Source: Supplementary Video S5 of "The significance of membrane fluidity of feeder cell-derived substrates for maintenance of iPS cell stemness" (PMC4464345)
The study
The authors treat mouse embryonic fibroblasts (MEFs), used as feeder cells for mouse iPS cells, with mitomycin C or fix them with 2.5, 5, 10 or 14% formaldehyde for 10 min. They measure the behaviour of a membrane protein in these cells and test how well the cells serve as feeders.

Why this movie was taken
It appears to be one of five single-molecule recordings, one per treatment. The caption does not name the treatment; from the order of the videos it is probably 14% formaldehyde, but this is unsure. MEFs on glass were transiently transfected with EGFR tagged with monomeric GFP and imaged by TIRF microscopy (60x, 488 nm, 25 °C), which shows the basal plasma membrane. Bright spots on the grey-scale image report EGFR-GFP molecules. The methods give 30.5 ms per frame; the movie's playback timing and scale are not stated. Single panel, 75 by 75 pixels; the coloured strip at the edge is not explained and may be a file artefact.

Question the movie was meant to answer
Do individual EGFR-GFP molecules change position in the membrane of MEFs after this treatment, and if so how far?

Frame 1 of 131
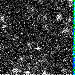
EGFR, a receptor tyrosine kinase that crosses the membrane once, sits here in the basal plasma membrane of a fibroblast, with an extracellular ligand-binding region and a cytoplasmic kinase tail. In living cells, unliganded receptors diffuse laterally, typically at about 0.1 µm²/s, slowed by the cortical actin network, by dimerisation and by capture in clathrin-coated pits. If each frame is one 30.5 ms exposure, such a receptor would wander roughly a micrometre over the 131 frames. Formaldehyde joins lysines and other reactive groups through methylene bridges, so it could tether EGFR to neighbouring proteins and the cortex, although most lipids are not crosslinked and some receptors might escape. The movie tests how far that tethering goes.

At the start, EGFR-GFP is sparse at the basal surface: one compact, bright spot lies near the middle of the membrane patch, with a weaker one beside it, and several broader patches lie toward the periphery. The compact spots are probably single receptors or small oligomers, while the broader patches could be clusters, coated pits or vesicles close to the membrane. Much of the fine grain is likely camera noise, so the faintest specks cannot be counted as receptors. One frame cannot show whether any receptor is mobile; the test is whether these spots persist in place.

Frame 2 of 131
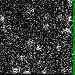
The brighter EGFR-GFP assemblies hold their places in the basal membrane over this one step: the central spot and the main peripheral patches reappear at almost the same positions. This fits tethered receptors but does not show tethering. At 0.1 µm²/s, a free receptor would move only about 0.1 µm in 30.5 ms, probably a pixel or less, and clusters or coated pits would stay put this long even in a living cell.

Brightness and outline vary more than position. One patch in the upper periphery dims, the central spot changes shape, and a signal appears beside it toward the periphery. With so few photons per exposure, shot noise and GFP blinking could explain all of this, so I would not read it as receptors arriving or leaving. Many of the small specks do not recur, which supports treating them mostly as noise. Persistence over many more frames is the real test.

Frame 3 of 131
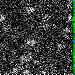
The EGFR-GFP assemblies mostly keep their sites in the basal membrane, but the central spot, which I had counted among the persistent ones, is no longer distinct. The weaker signal beside it brightens and broadens in the same step, with two peaks about one spot width apart, which could be mistaken for a receptor jumping. That signal was already present in the previous frame, though, and the gap is more than two spot widths, far above the roughly 0.1 µm expected from free diffusion in one 30.5 ms step. More probably, GFP in the central spot blinked or bleached while a neighbour, perhaps a second receptor next to the first, lit up. Receptor loss from the evanescent field cannot be excluded.

The upper-right patch that dimmed earlier is now nearly undetectable. A different receptor site at upper centre, faint in the first frame, is brighter instead; the two are far too widely separated for one molecule to have moved between them in this time, so blinking or photon noise at each site explains them better. Patches along both sides and the lower edge recur in place. This fits tethering, but the interval is still too short to separate crosslinked receptors from slow clusters or coated pits.

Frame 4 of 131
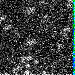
EGFR-GFP stays at most of its established sites in the basal membrane. The patch near the middle, the upper-centre patch, the one at the far left and the groups along the lower edge all recur within about half a spot width. Successive exposures seem to share part of their signal, so recurrence over a single step counts for little; recurrence since the first frame counts for more.

The clearest change is the loss of a bright signal at the right margin. The receptor patch further down that margin was already present, so this is not a jump between them. GFP blinking, bleaching or noise fits better, and the signal's place beside the edge artefact makes it weak evidence. A patch at the left brightens over an area already faintly lit, so it need not be a new arrival.

My earlier split between compact and broad signals now looks doubtful. The patch near the middle is drawn out to about twice a single spot's length, so it is probably two receptors lying side by side, while other broad patches could be blurred images of one receptor. About 0.1 s in, free diffusion would give only roughly 0.2 µm, so tethering remains unproven.

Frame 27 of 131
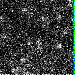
EGFR-GFP now sorts into two populations in the basal membrane, after about 0.7 s. One is anchored: receptors on the right, at the far left, left of centre and along the lower edge stay within about half a spot width. The compact central spot that vanished early relights at its original site within about 0.2 s and is the lower of the two signals now right of centre, so GFP blinked on a receptor that had not moved. A bright lower-edge receptor disappears within a few frames, which fits bleaching but could be departure.

The other population moves. The broad central patch separates: one receptor stays, while its neighbour slides away over about six frames, roughly two spot widths, and then becomes faint. The upper of the two signals right of centre arrives from that side soon after, so it may be the same molecule. In the upper left, a receptor glides through a series of neighbouring positions and ends about two spot widths from where it lit up. It now outshines the fixed receptor at upper centre, which could be mistaken for that receptor having moved.

If the spots are diffraction-limited, about 0.25 µm wide, such travel in about 0.5 s is what a receptor at 0.1 µm²/s would do. So fixation, if that was the treatment, has tethered part of the EGFR and left part free to diffuse.

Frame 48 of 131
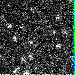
The anchored and mobile EGFR-GFP populations stay distinct over about 0.64 s more. Receptors on the right, at the far left, upper right, centre and two lower-left sites recur within about half a spot width, well inside the 0.5 µm or so, two spot widths, that a free receptor would typically cover. The anchored left receptor is faint at the start, shines, goes dark for a frame or two and relights at the same site, so blinking explains it better than travel.

Other receptors plainly move. One that was faint at the far left drifts inward, below the anchored left receptor, and covers about two spot widths in roughly 0.5 s, passing through intermediate positions. The upper-central receptor holds its site at first, then slides a little over one spot width and stays faint. A signal beside the receptor near the right margin merges with it, and that site more than doubles in brightness, probably because two receptors then lie within one blurred spot.

The pair right of centre goes dark without moving off, as expected from bleaching or blinking, and a receptor lower down becomes newly distinct. Immobile receptors therefore share this membrane with ones that diffuse at ordinary speed, which points to incomplete tethering. Neighbours held in stable pits could also contribute to the fixed class.

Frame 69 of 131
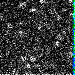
A mobile EGFR-GFP molecule crosses the left of the field during this 0.64 s, while anchored receptors around it stay put. The receptor below the anchored left one glides toward the upper left, covers over three spot widths in about 0.4 s, then doubles back; it is now one of the upper-left signals. It was therefore not lost to bleaching, and its continuous path over many frames makes a chain of separate blinking molecules unlikely. Another signal near the top of the upper left is also newly visible.

The receptors at the left, upper centre, upper right and near the right margin recur within about half a spot width. Two neighbouring lower sites go dim together and brighten again close to their old positions, which resembles blinking at fixed anchors.

The second signal beside the right-hand receptor appears as the over-bright site near the right margin falls back to about half its brightness, with a streak between them for a frame or two. A receptor probably left that site and moved about two spot widths inward, although the step is fast enough that one GFP going dark as another lit cannot be excluded. The right-hand receptor's own small displacement could be overlap with this neighbour. The central receptor dims at its site.

The mobile receptor's path fits ordinary diffusion, so crosslinking does not hold all EGFR here.

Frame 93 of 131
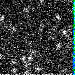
The two EGFR-GFP classes are clearest at the left over this 0.73 s or so. The anchored left receptor goes dark for roughly 0.35 s. Meanwhile the mobile receptor that had reached the upper left glides back, about three spot widths in some 0.3 s, and arrives beside the anchored site. That site then relights in place, and for a few frames the two overlap as one very bright spot. By this frame the anchored receptor is faint again, and the signal just beyond it is the mobile neighbour. One receptor blinking and another passing by could look like a single receptor breaking up.

The right-hand receptor's companion also moves: it slides about two spot widths away over some six frames and then fades, so it was not simply bleached in place. A lower receptor goes dark for about 0.3 s, stays faint for a while and relights at its own site, which fits blinking on an anchored molecule. The upper-centre receptor dims just before this frame while a neighbour shines about two spot widths away; with other mobile receptors nearby, this need not be a jump.

Receptors at the far left, upper right and on the right, and the neighbouring lower ones, recur within about half a spot width. Receptors at the lower edge and lowest left are again distinct. Partial tethering, with a mobile minority, fits better than uniform immobility.

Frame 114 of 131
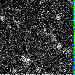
Anchored and mobile EGFR-GFP remain side by side after another 0.64 s or so. The right-hand receptor and those at the lower edge and lowest left recur within about half a spot width. The upper-right and far-left receptors become faint a few frames earlier, then brighten again at their old sites, and the anchored left receptor also goes dark and relights in place. GFP blinking on anchored receptors explains these far better than molecules leaving and returning.

The mobile receptor beside the left anchor moves off again: it passes through intermediate positions over about ten frames, covers over two spot widths, and is now the signal beside the left receptor, where it lingers. The upper of the two neighbouring lower signals is replaced by one about a spot width closer to its partner, so the pair is now blurred together; a short shift and the lighting of a third receptor would look alike. Right of centre, faint signals keep changing shape and place, probably several mobile receptors that cannot be followed singly.

The receptor near the right margin, bright a few frames ago, is dark now. This may be a dark state as well as bleaching, so I would not call it lost. The intermittent signal further along that margin is too far away for a single move to be likely. Gliding is visible here, so tethering is incomplete.

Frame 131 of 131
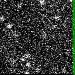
Much of the EGFR-GFP population ends the recording anchored, with a mobile minority still wandering among it. Receptors at the far left, left, upper right, top and lower edge recur within about half a spot width after 0.52 s more. The far-left receptor is dark until just before the end and relights in place, again fitting GFP blinking. The receptor near the right margin also relights at its old site, shines for several frames and fades, so its earlier loss was a dark state or came from several emitters at one site. The receptor below the lower pair is a long-standing site that had dimmed and is bright again in place.

The right-hand receptor and the central one, both present since the start, fade where they stand and stay dark to the end, as expected from bleaching.

The left receptor's neighbour moves back past the anchor, though faint for part of the way, and ends more than three spot widths from where it was, on the other side. This continues the wandering seen earlier and is too large for localisation error.

Over roughly 4 s, free diffusion would typically carry a receptor over 1 µm. The anchored receptors show nothing like this, but the wanderers do cover such distances piece by piece. Crosslinking would explain the anchored class, with stable pits as an alternative; it has not immobilised every receptor.

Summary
EGFR normally diffuses laterally in the fibroblast membrane, slowed by the cortex, dimerisation and coated pits. Formaldehyde can crosslink its protein domains to neighbouring proteins and cortex, so lateral motion should fall even if lipids stay fluid.

Over about 4 s (assuming 30.5 ms per frame), visible EGFR-GFP falls into two classes. About a dozen sites are anchored: their brightness fluctuates, but receptors at the far left, left, upper right, lower left and lower edge are at the same places at the start and end, allowing for dark spells. In the kymograph, a lower site goes mostly dark from about 2.2 to 2.7 s (frames 72–88), then relights in place. Between the anchors, a minority glides. A central receptor slides away from a fixed neighbour at about 0.3–0.4 s (frames 9–14). One at the left moves inward from about 0.9 s, reaches the upper left by 1.9 s (frame 62), returns beside the left anchor by 2.8 s (frame 91), and is probably the one that keeps wandering there to the end. The right-hand and central receptors fade in place late on, probably by bleaching.

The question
Yes, for some molecules. Anchored sites move no more than about half a spot width, and their spread does not grow with time, so it is probably localisation error, roughly 0.1 µm or less if spots are diffraction-limited (about 0.25 µm wide). Mobile receptors cover two to more than three spot widths, about 0.5 to 1 µm, in 0.3 to 1 s. With the same ruler this is of the order of 0.1 µm²/s, similar to the 0.16 µm²/s reported for resting EGFR-GFP in living cells (PMC6076334). No scale is given, so these are estimates.

Among the other recordings of the series, three hold most of their spots in place and one lets nearly all wander; this one lies between. That mixture would suit partial fixation and is not what I would expect of the strongest dose, if immobility rises with dose. The treatments are not named in the recordings, so neither the dose nor fixation as the cause of the anchoring is established. Stable pits could look similar, and living cells also have some immobile EGFR. Fast receptors may be blurred into the background.

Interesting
1. Tethering seems to be nearly all or none: receptors either stay put or diffuse at ordinary speed, side by side. A crosslink to the cortex would do this to one molecule and miss the next. Receptors that still move after formaldehyde alone have been seen before: more than 70% of LYVE-1 stayed mobile in 1% PFA, and adding 0.2% glutaraldehyde stopped it (PMC5051640). The two classes are clear; the cause is not. Imaging the same cell before and after fixation, with glutaraldehyde as a comparison, would test it.

2. Anchored sites darken for up to about 0.5 s and relight in place. One GFP could be blinking, or several receptors could share a cluster or pit. Return to the same site is fairly sure; the number of molecules is not. Photobleaching step counts and clathrin co-imaging would separate these.

3. Moving receptors pass close to anchored ones and move off again, as at the left near 2.8 s (frames 89–104), with no sign of lasting capture. Brief overlap then looks like brightening or breaking up of a single receptor. Whether they bind at all is unknown. Two-colour tracking, or labelling a smaller fraction of receptors, would tell overlap from contact.

